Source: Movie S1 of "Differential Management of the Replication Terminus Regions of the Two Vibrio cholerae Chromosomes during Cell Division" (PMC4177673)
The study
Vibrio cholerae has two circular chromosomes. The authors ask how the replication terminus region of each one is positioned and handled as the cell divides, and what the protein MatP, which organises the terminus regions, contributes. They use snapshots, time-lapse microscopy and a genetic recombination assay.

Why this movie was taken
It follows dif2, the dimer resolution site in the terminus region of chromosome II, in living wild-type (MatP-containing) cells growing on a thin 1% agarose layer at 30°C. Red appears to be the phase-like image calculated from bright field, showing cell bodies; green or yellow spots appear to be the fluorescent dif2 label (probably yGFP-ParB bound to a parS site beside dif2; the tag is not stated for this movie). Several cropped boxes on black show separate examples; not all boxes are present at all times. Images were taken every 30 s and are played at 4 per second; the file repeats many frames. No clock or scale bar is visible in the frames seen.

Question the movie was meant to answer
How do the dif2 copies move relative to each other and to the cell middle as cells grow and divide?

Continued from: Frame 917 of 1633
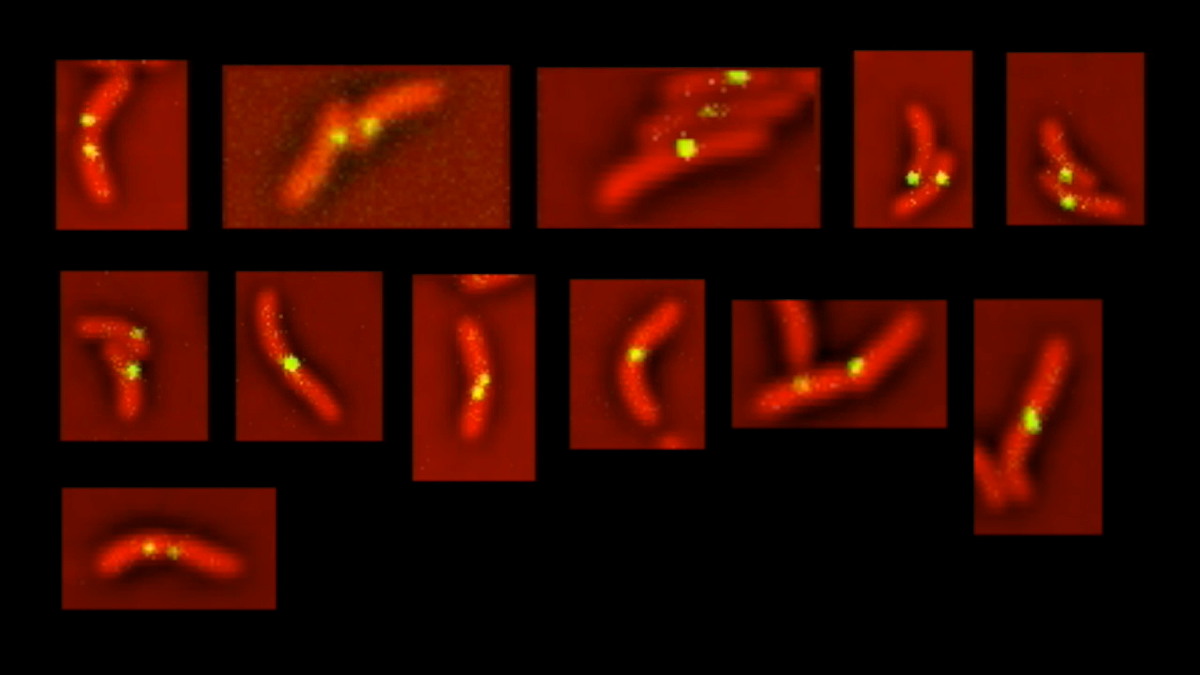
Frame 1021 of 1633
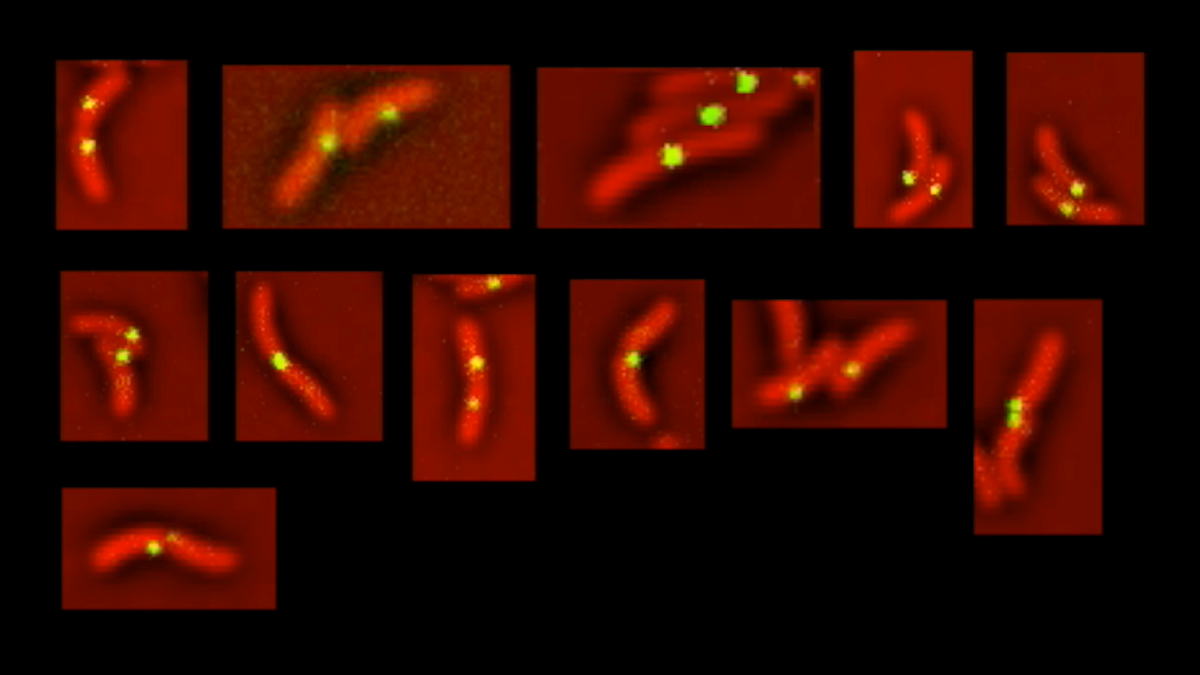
The long cell divides abruptly: after its bend sharpens, the daughters' new ends slip past each other within a few time points, about a minute or two, probably as the last wall holding bent daughters under strain gives way. Its dif2 copies had already spread to either side of the division site and now lie inset from the new ends, one near its daughter's middle. My earlier rule that dif2 stays beside the septum until constriction is therefore common but not obligatory.

In the pair of daughters from the longest-looking cell, one copy leaves its new pole and reaches about mid-cell, while its sister stays closer to its new end. This supports release from the pole after division, perhaps as septal or MatP contacts loosen. Other divided pairs mostly keep dif2 near the new ends.

Among undivided cells, two pairs spread progressively along the cell axis; one of them belongs to the isolated cell of the first frame, whose sisters are now well apart. One pair opens then nearly closes, another merges before just reopening, and the remaining bent cell's focus stays merged, so reversible cohesion or confinement still operates.

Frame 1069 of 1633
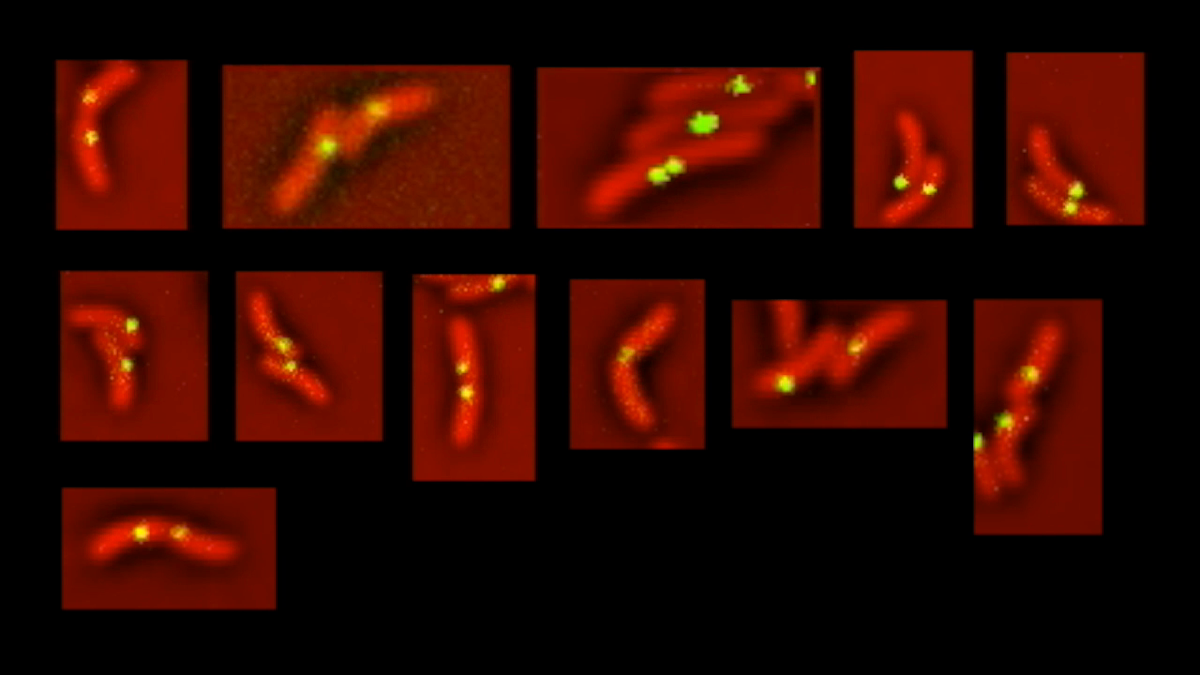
Division can follow very soon after dif2 sisters become visibly separate. One smooth, undivided cell begins with a single merged focus at mid-cell; within about two minutes this becomes a touching pair, then two copies with a clear gap along the axis, and then the daughters abruptly slip past each other, with one copy beside each new end. These sisters had been far apart earlier and had come back together, so their late closeness need not mean they were still linked; shared hold at the septum or simple confinement would also keep them there.

A second cell, lying against a neighbour, also constricts. Its copies separate along the axis, a waist narrows between them, and they move away from it as it deepens into a sharp step, so here dif2 is inset from the new ends rather than beside them.

After division, both copies in the former long cell shift farther inward from their new ends, one going past its daughter's middle toward the old pole. Release from the division site can therefore overshoot a mid-cell position. The daughters of the longest-looking cell keep their asymmetry.

Undivided cells remain varied: a crowded cell's focus resolves into a persistent touching pair, another pair opens to a clear gap, and one spaced pair draws closer. The remaining bent cell's sisters stay unresolved, consistent with continued cohesion or confinement.

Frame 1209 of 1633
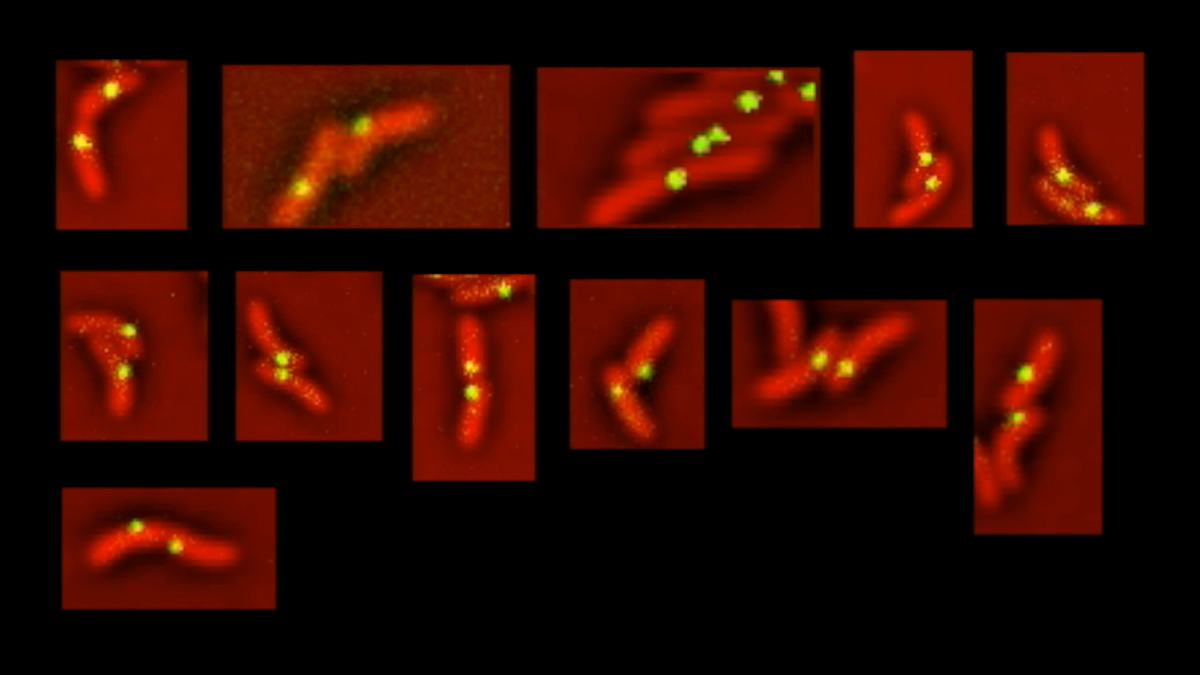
The last bent cell whose dif2 sisters had stayed merged, for roughly a quarter of an hour, now separates them and divides. Its focus resolves along the cell axis, a notch then deepens between the copies while the gap holds, and the daughters' new ends slip apart, each with dif2 near its new pole. The gap opens before the notch is visible, so septum closure need not be what parts these sisters, though it makes the parting final. Earlier work also found that the terminus sisters of chromosome II separate before those of chromosome I (PMC4091711). In the cell that had just constricted against a neighbour, the new ends now slide past each other, completing its division.

The inward shift in the former long cell was not committed release. Both copies travel back over successive time points and settle beside the new ends, so dif2 may remain mobile within each young nucleoid or be recaptured there. The daughters of the longest-looking cell also reverse their asymmetry: one copy moves inward while its sister returns toward its new end. In another divided pair, both copies now leave the new ends.

In the crowded group, one focus resolves while a neighbouring pair opens, closes and finally merges, so reunion still operates before division.

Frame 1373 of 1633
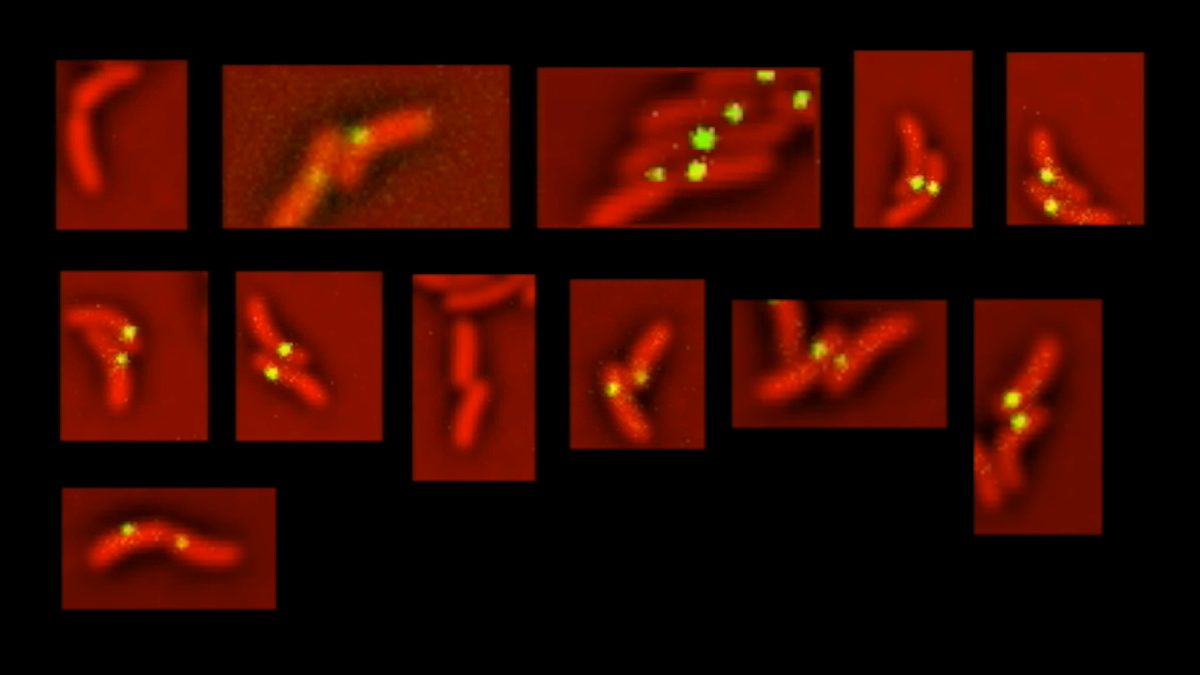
Another cell completes division with its dif2 sisters already sorted. The straight cell's copies flank its middle, then its daughters' new ends slip sideways within a few time points, leaving dif2 beside each new pole. At the end every focus there, and in the smoothly bent cell (the isolated cell of the first frame), disappears in a single image while the cell outlines stay sharp; the neighbours go dark at the same moment, so this is a missed fluorescence image and says nothing about dif2.

Young daughters that had moved dif2 inward now mostly bring it back. One copy far toward an old pole returns stepwise to the new end, and the outlying copy in the daughters of the longest-looking cell also comes back part of the way after several reversals. Release therefore looks temporary: dif2 probably roams within the young nucleoid and is recaptured near the new pole, perhaps by MatP. In earlier work too, the chromosome II terminus was not closely tethered to the new pole (PMC4091711).

Undivided cells remain elastic. One wide pair narrows, then spreads again. In the crowded group, a pair opens and remerges, while a neighbour's single focus resolves into two unequal copies that keep apart.

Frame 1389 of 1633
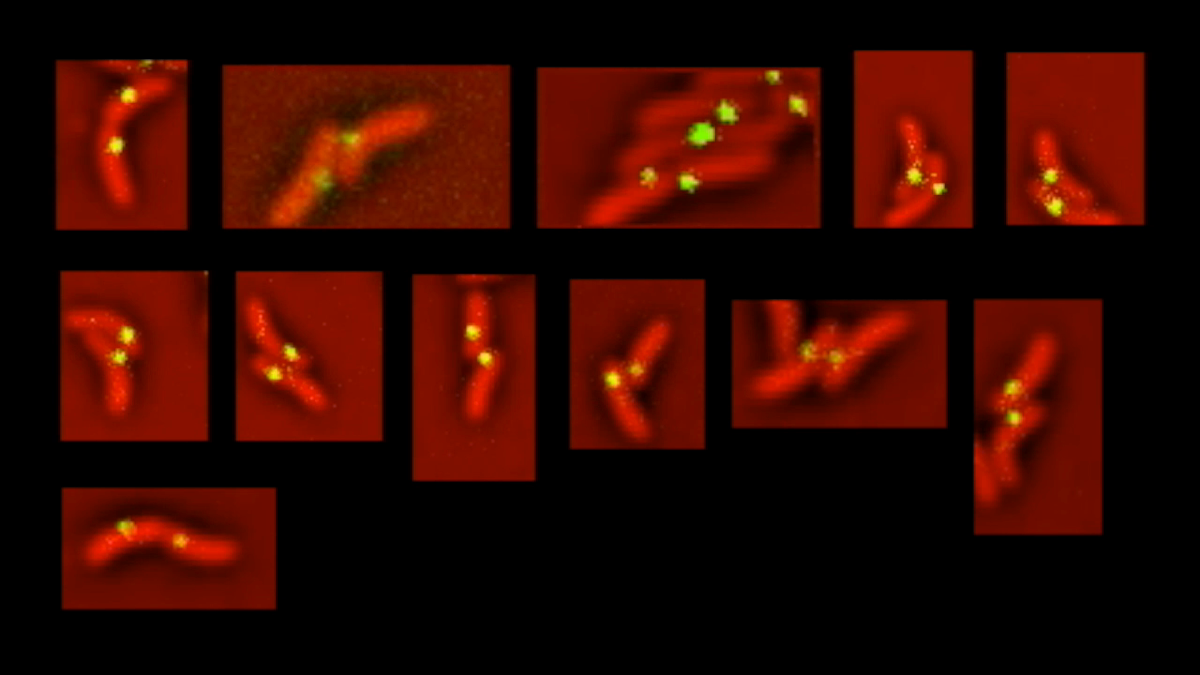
The straight cell's daughters have kept dif2 beside their new poles, and the smoothly bent cell still carries two resolved sisters. Their foci return after a short dark and out-of-focus stretch, which was an imaging lapse. What the copies did meanwhile went unseen, but the straight pair's arrangement fits retention near the division site after separation. In the bent cell the sisters sit on either side of the middle, one nearer to it than the other, with no clear notch.

Elsewhere little changes. Several divided pairs keep dif2 near the new ends with only small shifts, probably local movement within the young nucleoid. In the undivided cell with the widely spaced pair, the sisters stay apart without constriction, and the recently resolved pair in the crowded group also stays separate. Separation can therefore be held for a while before pinching becomes visible.

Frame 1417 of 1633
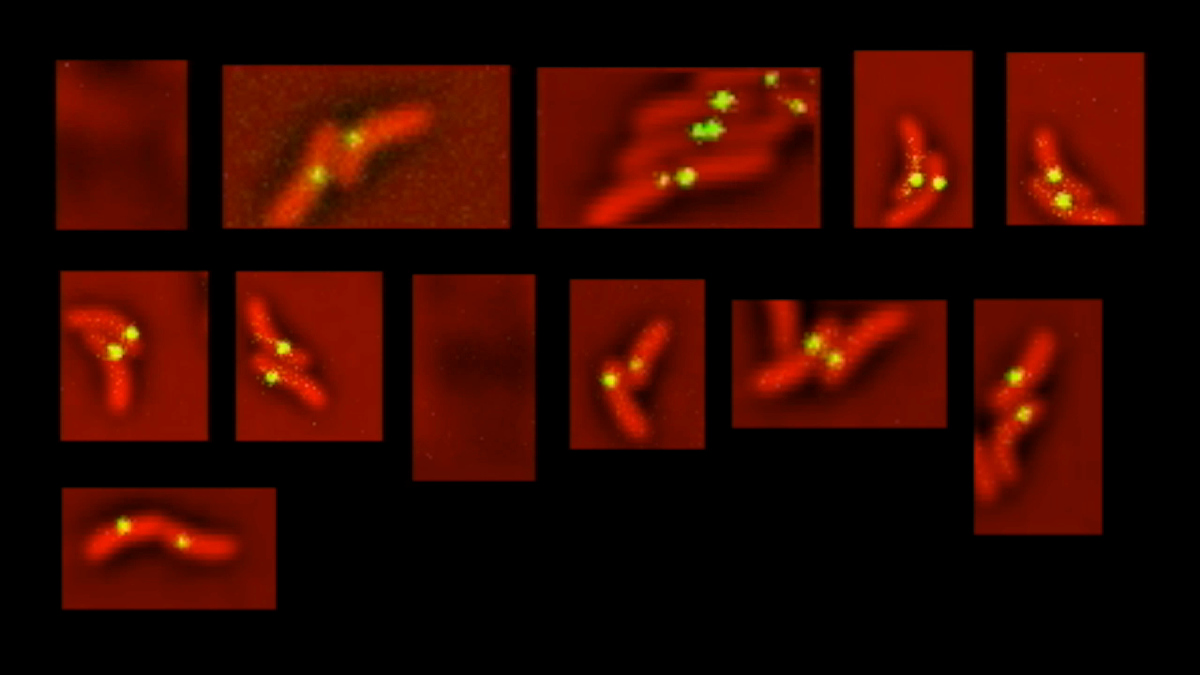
Loosely held dif2 sisters still roam around mid-cell. In the crowded group, one undivided cell's pair closes from a clear gap until the sisters touch, reopens, then narrows again, so even recently separated copies can return. This weakens my suggestion that they had parted stably. In the undivided cell with the widely spaced pair, the copies draw slightly together and re-space without constriction, consistent with local nucleoid movement and a weak tether or shared confinement.

Divided pairs mostly keep dif2 near the new ends with small shifts, so nothing here suggests a committed return to mid-cell. The straight cell's daughters, still offset side by side, hold dif2 beside their new ends for two more images. Then its foci and those of the smoothly bent cell vanish together and both images blur, a second imaging lapse that ends what can be said about them. When last seen, the smoothly bent cell was still undivided, with its sisters well apart on either side of the middle.

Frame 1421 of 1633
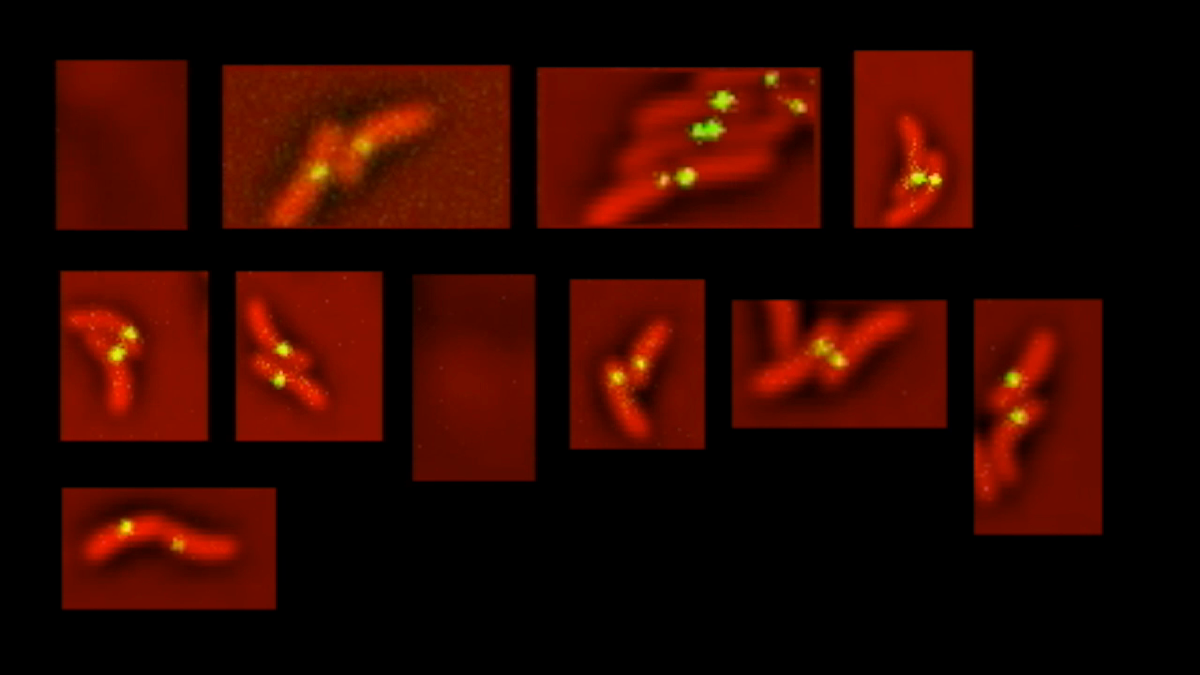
Little changes over this interval: dif2 makes only small local movements, as expected for a locus jiggling within the nucleoid while staying in its part of the cell. In one of the pairs that divided early, the two copies draw closer by about a quarter and nearly touch. They belong to separate daughters whose bodies overlap, so this is closeness across two envelopes rather than the sister reunion seen before division. Other daughters' copies shift slightly but remain near the new ends, consistent with loose retention there, perhaps through MatP, though slow diffusion in a crowded nucleoid would look the same over so short a time.

The undivided cell's wide pair narrows slightly, still flanking the middle without a notch, a shift too small to count as a return. The crowded group looks identical, probably a held image, so it cannot show that its dif2 copies are stable. One divided pair is no longer displayed, which ends its record rather than marking a cellular event.

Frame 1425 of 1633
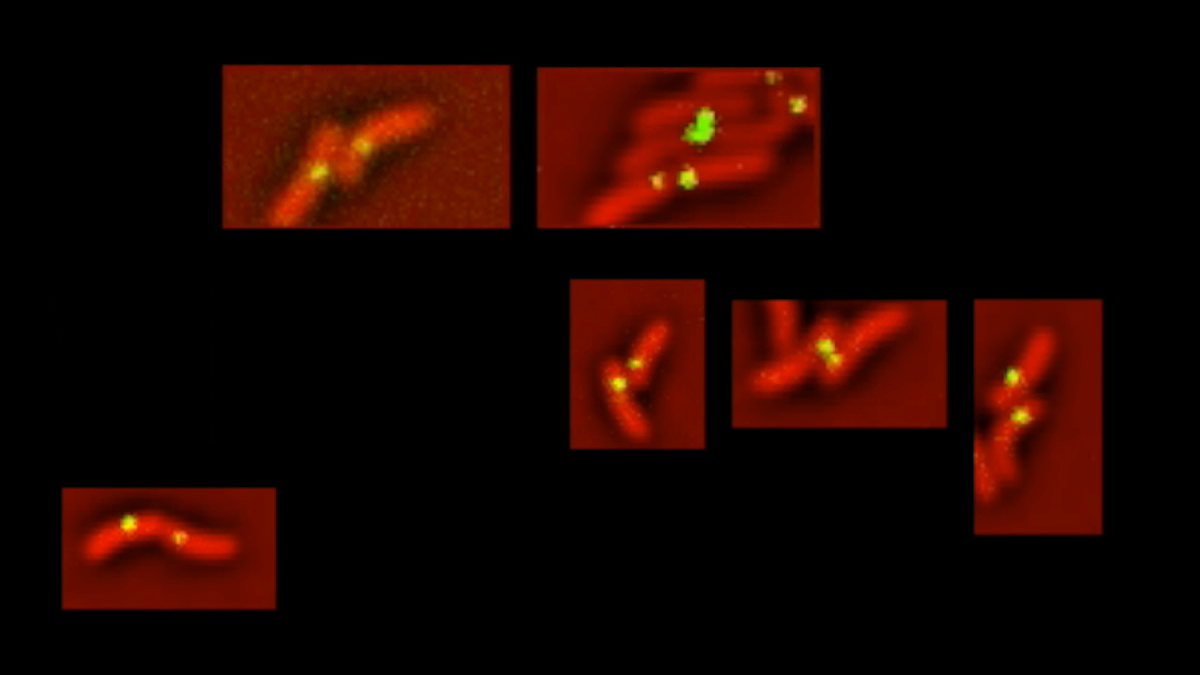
Before division, dif2 still moves freely around mid-cell, most clearly in the crowded group. There, one undivided cell's touching sisters move slightly apart along its axis, as they have done before. Just above, a separate focus and an elongated one draw into a single bent cluster. Because these cells lie flank to flank, this could be foci in neighbouring cells approaching across their envelopes, so I would not count it as a reunion of sisters.

In the remaining divided pairs, dif2 stays near the new ends with only small shifts; in one, the copies nearly touch, but they belong to separate overlapping daughters. The undivided cell keeps its wide pair flanking the middle, without a notch, so its separation is holding even though division is not yet visible. This fits local nucleoid movement, with or without MatP-dependent retention. Five examples leave the display, which ends their records and says nothing about their fate.

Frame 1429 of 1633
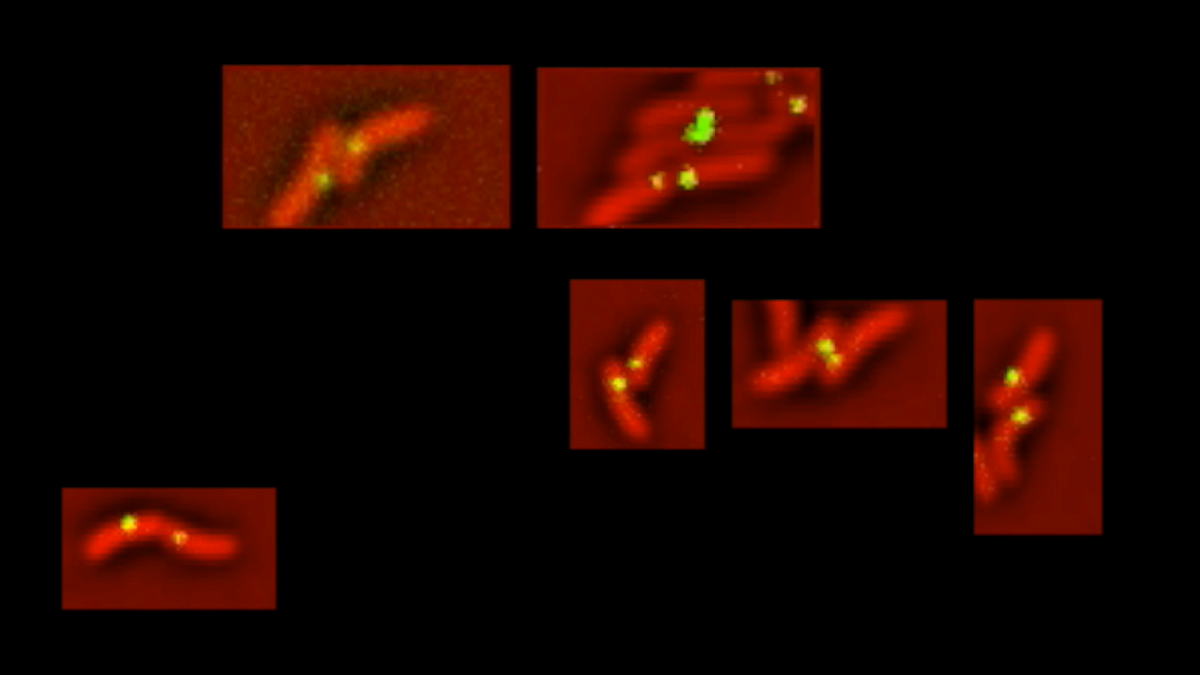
In the divided pair from the longest-looking cell, dif2 makes only small local movements, as expected for a locus jostling within each young nucleoid. One daughter's copy shifts slightly inward, away from its new end, and toward the side facing its sister cell. The other daughter's copy moves mostly across the cell's width. Both copies sit inset from the tips of the overlapping new ends, so dif2 here occupies a loose zone near the new pole and is not pinned to the tip. MatP or leftover septal contacts could set that zone, but a crowded nucleoid alone would also keep the locus local over so short a time. The step is no larger than earlier back-and-forth shifts, so it is not a return to mid-cell.

The other examples look identical to before, probably as held images, so they add no evidence that their copies are stable, including the wide pair in the undivided cell.

